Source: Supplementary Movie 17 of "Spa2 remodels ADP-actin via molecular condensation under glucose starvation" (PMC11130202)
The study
The authors ask how budding yeast actin is reorganised when energy runs low, and which proteins act on actin in its ADP-bound state. They combine yeast imaging with purified proteins, including fragments of the scaffold protein Spa2.

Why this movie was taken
It is a cell-free TIRF microscopy assay testing Cof1 (yeast cofilin, known to sever and depolymerise actin filaments) on ADP-actin. Filaments were polymerised for 30 min from 3 µM ADP-actin monomer (rabbit muscle actin; 10% Oregon Green 488-labelled, 0.5% biotin-labelled), then 100 nM Cof1 was added. Left panel: ADP-actin + Cof1. Right panel: the same, but polymerised with 5 µM Spa2(1-535), an N-terminal fragment (labelled Spa2-535). The grey signal is labelled actin; Spa2 and Cof1 are not visible. The printed clock runs from 00:00 to 11:40 (read as min:s), about 10 s per frame over 71 frames. Scale bar 2 µm. The matching figure images were deconvolved; whether the movie was is not stated.

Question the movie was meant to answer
How do ADP-actin filaments formed with or without Spa2(1-535) behave over time after Cof1 is added?

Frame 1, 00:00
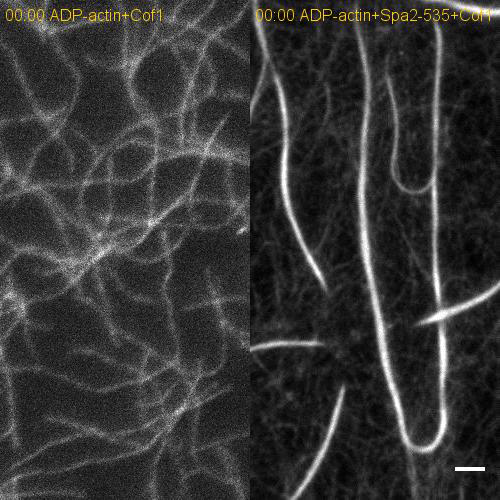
The system is purified actin held entirely in its ADP state, as when a cell's ATP runs low. ADP-actin assembles poorly: in other work its critical concentration is close to 2 µM, so 3 µM leaves only a modest surplus to polymerise. Without an ATP or ADP-Pi cap, the whole filament should be open to cofilin, which prefers ADP subunits, binds cooperatively and twists the filament. Filaments tend to break where decorated and bare stretches meet, and low, sub-saturating cofilin, as the 100 nM Cof1 here probably is, generally favours severing. The experiment asks whether assembly with Spa2(1-535) changes that outcome.

At clock zero, both actin populations are still largely intact. Actin alone forms a loose web of thin, curving filaments that cross freely and merge in places into brighter strands, without obvious widespread fragmentation. With Spa2(1-535), actin is gathered into long, thick, smooth cables, one bent into a hairpin without breaking, over a faint mesh of thin filaments. The tapered tips and the thin strand joining a cable suggest that the cables are bundles of many filaments, probably crosslinked by Spa2, which is unseen. Such packing could hide Cof1's binding sites or hold severed pieces together; this frame cannot say which, if either.

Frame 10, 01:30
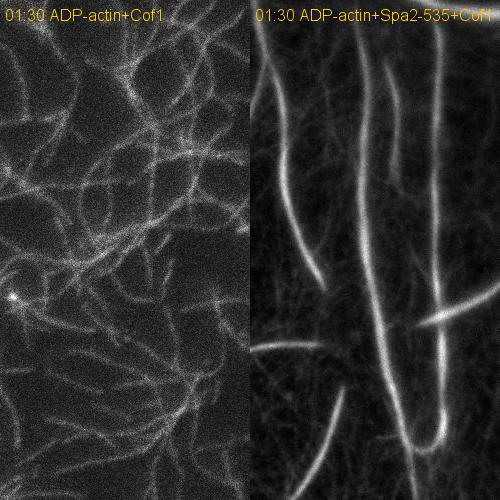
Cof1 is probably now severing the ADP-actin. Without Spa2(1-535), the web is still connected but opening: its largest connected piece falls from almost all the traced filament at the start to about half by 01:30. One long filament below the central strand keeps its length for over a minute, then appears as short pieces with gaps by 01:30. Breaks within a filament point to severing rather than loss from the ends alone, though loose segments can also swing out of the TIRF layer.

With Spa2(1-535), the straight cables hold their length and place, and the clearest losses fall on curves. The thin linking strand's U-bend loses more than half its signal by 01:00, leaving a faint arc and a straighter part with a fraying end. The hairpin's turn drops to about half while a straight tail beyond it gains about 40%, as if bent filaments broke or detached and relaxed. In other work cofilin severs bent filaments more efficiently (PMC10111394), so curves may be the bundles' weak points. Focus softens from about 00:40, but the straight cables keep at least 80% of their integrated signal, so blur alone does not explain the turn's loss.

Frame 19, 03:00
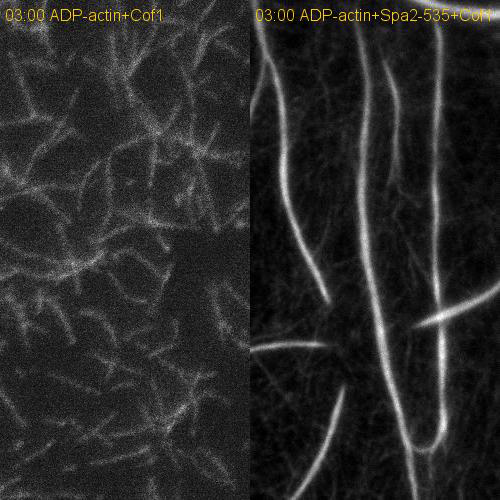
Cof1 has now probably cut enough links that the actin web without Spa2(1-535) is falling apart: by 03:00 no connected piece holds as much as a third of the traced filament. The thick central strand loses its connection to the neighbouring web by about 02:20; its freed end bends and shifts, and by 03:00 the strand itself has parted. Above it, one filament develops a gap partway along at about 02:00, and its lower piece fades by 02:50. The fan of long filaments below is mostly short fragments. Each cut also creates new ends from which ADP-actin can depolymerise, although some fragments may simply diffuse away from the surface.

With Spa2(1-535), the straight cables stay continuous while actin alone breaks up, which fits protection by bundling, by Spa2 bound along filaments, or both. The long free cable on the side away from the hairpin reaches about 0.7 µm further in the sharp frames at 02:30 than at the start, by growth or sliding. Focus sharpens again from about 02:20, showing that much of the earlier blur was optical, yet the hairpin's turn then has only about half its starting signal beside straight cables that keep over 90%. This supports curves as weak points.

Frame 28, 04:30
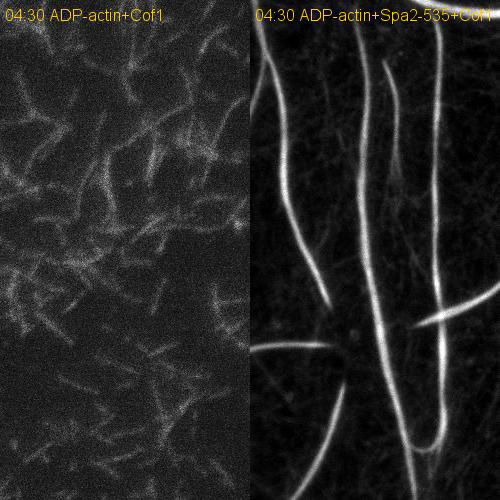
Cof1 activity has probably carried the actin without Spa2(1-535) from a web to disconnected pieces. The number of separate pieces stops rising by about 04:00, and the largest now holds only about a tenth of the traced filament. Below the central strand, a looped filament opens into an arc and a short straight rod, which part at 03:20 but meet again as they swing, for example at 04:00. The strand running down from the upper junction is reduced to a visible stub, by cutting or by swinging out of the TIRF layer. Surviving segments probably move about the few points where biotin tethers them, and can fall against neighbours. One upright filament is transiently joined or overlapped around 04:00 and looks thicker by 04:20, so local brightening need not mean new assembly.

With Spa2(1-535), the straight cables barely change, and one free tip edges further forward. The hairpin's turn stays connected but falls to little more than a third of its starting signal, so its filaments are still being lost or released. A thin thread also still spans the linking strand's former bend. These sparsely bundled curves would be more exposed to Cof1, though thermal motion out of the TIRF layer could contribute.

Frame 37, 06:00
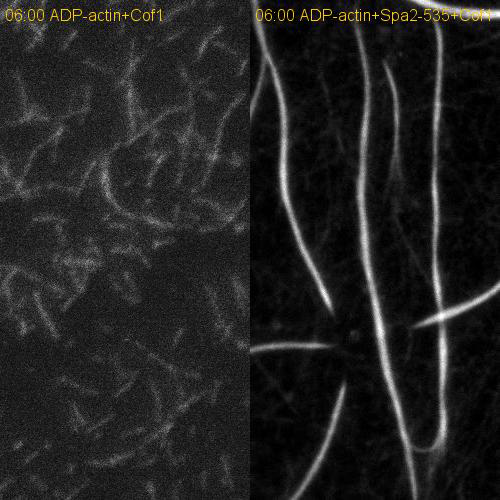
Without Spa2(1-535), earlier probable Cof1 severing now shows mainly as lost mechanical constraint. The thick strand below centre breaks into stubby fragments, and the straight rod beneath it leaves view after 05:30, by disassembly or by swinging out of the TIRF layer. Above, a descending strand held nearly straight until about 05:00 relaxes by 05:10–05:20 into a smooth arc, its lower part lying along a sideways strand and staying there. Loss of neighbouring links probably let it swing; side-by-side overlap or end-to-end annealing could both produce the longer contour. The strand that had been reduced to a stub reaches the diagonal strand again by 05:00, probably too quickly for ADP-actin growth, so at least part of its apparent loss was motion out of the TIRF layer.

With Spa2(1-535), straight cables stay unbroken and keep roughly 85% or more of their starting signal. The hairpin's turn, still a continuous thin arc, falls further, from about a third to about a fifth. So steep a local decline beside stable cables in the same sharp frames suggests continuing loss or release of bent filaments, although movement in depth could contribute.

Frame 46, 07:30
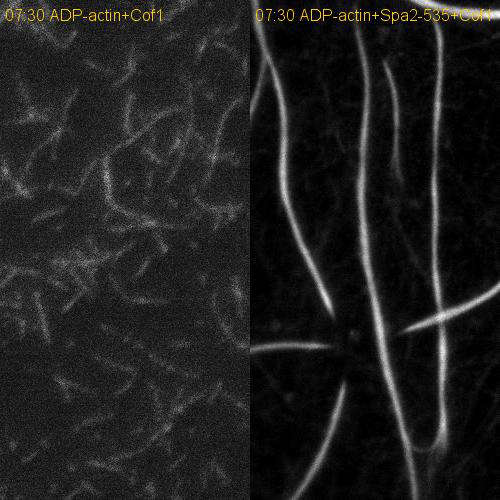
Actin without Spa2(1-535) is still coming apart, unevenly, as its pieces shift and separate. The upright strand above the central junction reaches the diagonal strand until about 06:30. By 06:40 its lower rod has swung off the diagonal and hangs from the upper piece at a kink; by 07:10 the two have separated there, and the rod swings back towards the diagonal. The kink may have been a Cof1 cut or only a contact between two filaments. The curved strand beside it survives, and its junction with the diagonal seems to open around 06:40–07:00 and close by 07:20, suggesting overlap rather than a fixed link. A straight rod like the one lost below centre reappears around 06:40–06:50, so that loss was probably motion out of the TIRF layer. Many fragments persist, perhaps because they are tethered, so severing has not yet led to wholesale depolymerisation.

With Spa2(1-535), thick cables remain unbroken. The crossing cable advances about 0.8 µm toward its neighbour, probably by sliding or adding filaments; its other end is out of view. The hairpin's turn survives only as a thin thread, with about an eighth of its starting signal. The thin cable's splayed end and background mesh also fade. Mesh thins without Cof1 too as Spa2(1-535) cables consolidate in Supplementary Movie 16, so joining bundles, bleaching and Cof1 loss could all contribute.

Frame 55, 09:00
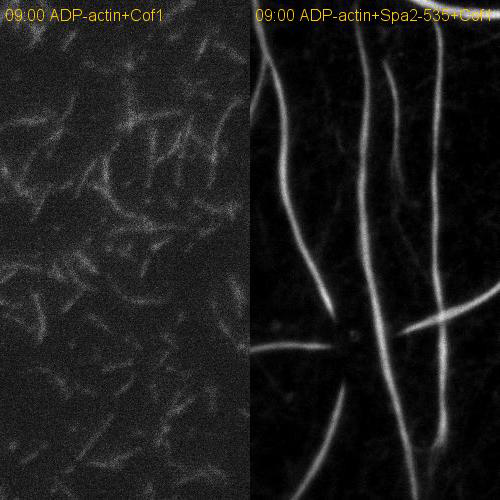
Actin without Spa2(1-535) now changes mainly by movement of existing pieces; the number of pieces is no longer rising, so new Cof1 severing is hard to detect. The long curved filament low in the field shows a gap at 07:40, looks joined at 08:10 and 08:50, and is separated again at 09:00, so its segments probably meet and part rather than being newly cut. The diagonal strand stays joined to the curved strand until about 08:40, then has parted by 09:00, its upper piece lying flatter, as if released to pivot. Because this junction earlier seemed to open and close, this too may be a separation of overlapping filaments. The curved strand also thins as a short side strand appears by 08:40, perhaps a filament peeling from a small bundle.

With Spa2(1-535), thick cables remain unbroken and their tips do not retreat. The hairpin's turn fades to a barely traceable thread, below a tenth of its starting signal by 09:00, while straight cables keep at least about 70%. Focus softens briefly around 08:20–08:40, but by 09:00 the cables are sharp, so neither defocus nor uniform bleaching explains this difference. Loss or release of bent filaments fits best, although local movement out of the TIRF layer could contribute.

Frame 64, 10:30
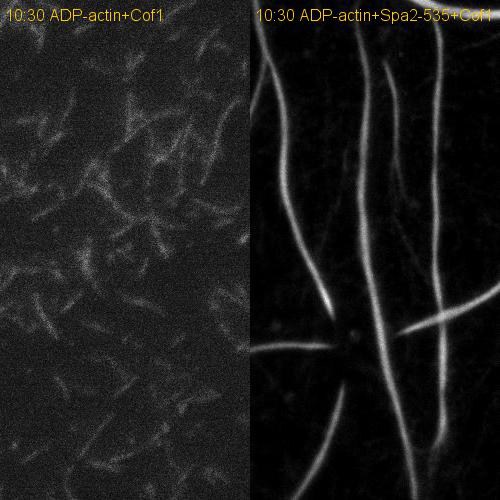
Actin without Spa2(1-535) is now mostly short segments that move more than they disappear, so this interval adds little clear new severing by Cof1. The curved filament below centre loses its bent arm by about 09:40, and the remainder becomes a straight rod that tilts by 10:20; cutting or release could explain this. Nearby pieces swing repeatedly between tilted and upright, probably around biotin tethers. The diagonal strand again meets the curved strand by 10:00, so their 09:00 parting was probably reversible contact, not a cut. Fragments that hardly move, such as the slanted rod low in the field, show that depolymerisation from ends is slow here.

With Spa2(1-535), thick cables keep their length and continuity. The thin cable's frayed end is traceable further again by 10:30, so its earlier fading was at least partly motion out of the TIRF layer, not loss. The hairpin's turn stays a barely visible thread, under a tenth of its starting signal, with no clear further decline: a few filaments may still span the bend after most have gone, or moved out of the TIRF layer.

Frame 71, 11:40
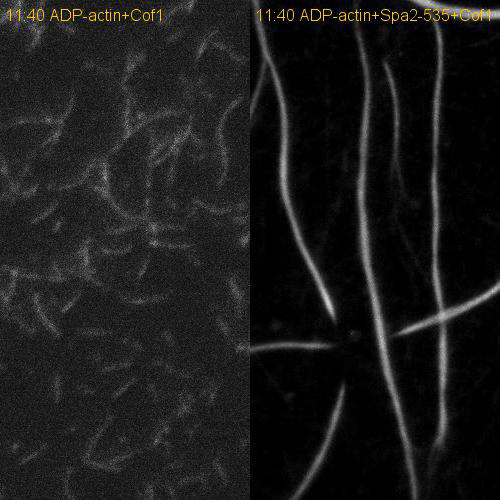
Short segments of actin without Spa2(1-535) now mostly swing and flex, with little clear new severing by Cof1. The strand below the central junction pivots from steep to nearly level by 11:00 and stays there, while a rod below it tilts back and forth. The upright strand's two separated pieces touch again from about 11:00 through a thin wavy thread, more likely contact between loose filaments than regrowth. Many segments persist, so Cof1 has dismantled the web without fully depolymerising it.

With Spa2(1-535), thick cables end the movie unbroken. The crossing cable's tip edges slightly closer to its neighbour, by sliding or growth. A faint thread at the hairpin's turn is still intermittently visible, so the bend is depleted rather than proven severed. The contrast fits Spa2-built bundles resisting Cof1, as could help preserve actin when energy runs low. In the study's Supplementary Movie 16, ADP-actin of similar age keeps its web without Cof1, which supports Cof1 as the cause of the collapse. In Supplementary Movie 11, thin ATP-assembled filaments still fragment under Cof1 with less Spa2(1-535), so bundling probably matters, though Cof1 binding is unseen here.

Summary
Energy-depleted actin is modelled here by filaments held in the ADP state, the form cofilin prefers. Cof1 should bind along them, twist the subunits and cut. Without Spa2(1-535), thin filaments form a connected web at 00:00. Gaps appear within filaments by 01:30; the largest connected piece then holds about half the traced filament, and about a tenth by 03:30. The number of pieces stops rising by about 04:00. Later changes are largely pieces swinging, parting and meeting again, probably around biotin tethers, with a slow loss of visible filament that bleaching could partly explain. Many short segments persist to 11:40, so fragmentation outpaces complete depolymerisation.

With Spa2(1-535), actin starts as thick cables, probably crosslinked bundles, over a faint mesh. The straight cables stay unbroken, their tips do not retreat, and they end with roughly 65–85% of their starting signal. Losses fall on bent or thinner structures: the linking strand's bend drops to a faint thread by 01:00, the mesh fades throughout, and the hairpin's turn falls to about half by 02:00, a fifth by 06:00 and under a tenth by 09:00.

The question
After Cof1 addition, ADP-actin formed alone breaks into short, mobile segments, whereas thick cables formed with Spa2(1-535) persist. The movie answers this behavioural question clearly for these two fields: compare 00:00 with 03:00 for the web's collapse, and 00:00 with 11:40 for cable survival. It has no Cof1-free panel, but in the study's Supplementary Movie 16 ADP-actin of similar age keeps its filaments without Cof1, so the collapse is probably Cof1's work. How Spa2 protects is only partly answered. In Supplementary Movie 11, thin ATP-assembled filaments with a tenth as much Spa2(1-535) and half as much Cof1 still fragment within about three minutes, so Spa2 at that level does not shield single filaments. Bundling itself is therefore the likelier protection, as for fascin, which greatly slows the start of cofilin clusters (PMC10949937). Denser Spa2 coating, reduced Cof1 binding, and crosslinks holding severed filaments together remain possible, and internal cuts within a cable would be hidden.

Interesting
The hairpin's turn loses over half its signal between 00:00 and 03:00 while a straight tail beyond it gains about 70% and nearby straight cables change little. Bent filaments may break or detach and realign along the straight path, so curvature could be a weak point; cofilin is reported to sever bent filaments more efficiently (PMC10111394). The change is clear but its cause is uncertain, since filaments could release without being cut. Labelled Cof1 on deliberately bent bundles, with and without Cof1, would test this.

Two cable tips advance clearly: the long free cable away from the hairpin by about 2.2 µm, mostly before 04:00, and the crossing cable by about 1.4 µm, mostly after 06:00. Filaments may slide, or ends may grow from actin released elsewhere. I am fairly confident of the movement, not of its mechanism. Sparse speckle labelling or a second colour of added monomer would distinguish them.

The mesh fades while the cables persist, but this is weak evidence for Cof1 attack: mesh also thins without Cof1 in Supplementary Movie 16 as cables consolidate, and bleaching affects faint filaments most. Comparing single filaments and bundles of graded thickness, with labelled Spa2 and Cof1 and reduced illumination, would test whether packing protects.

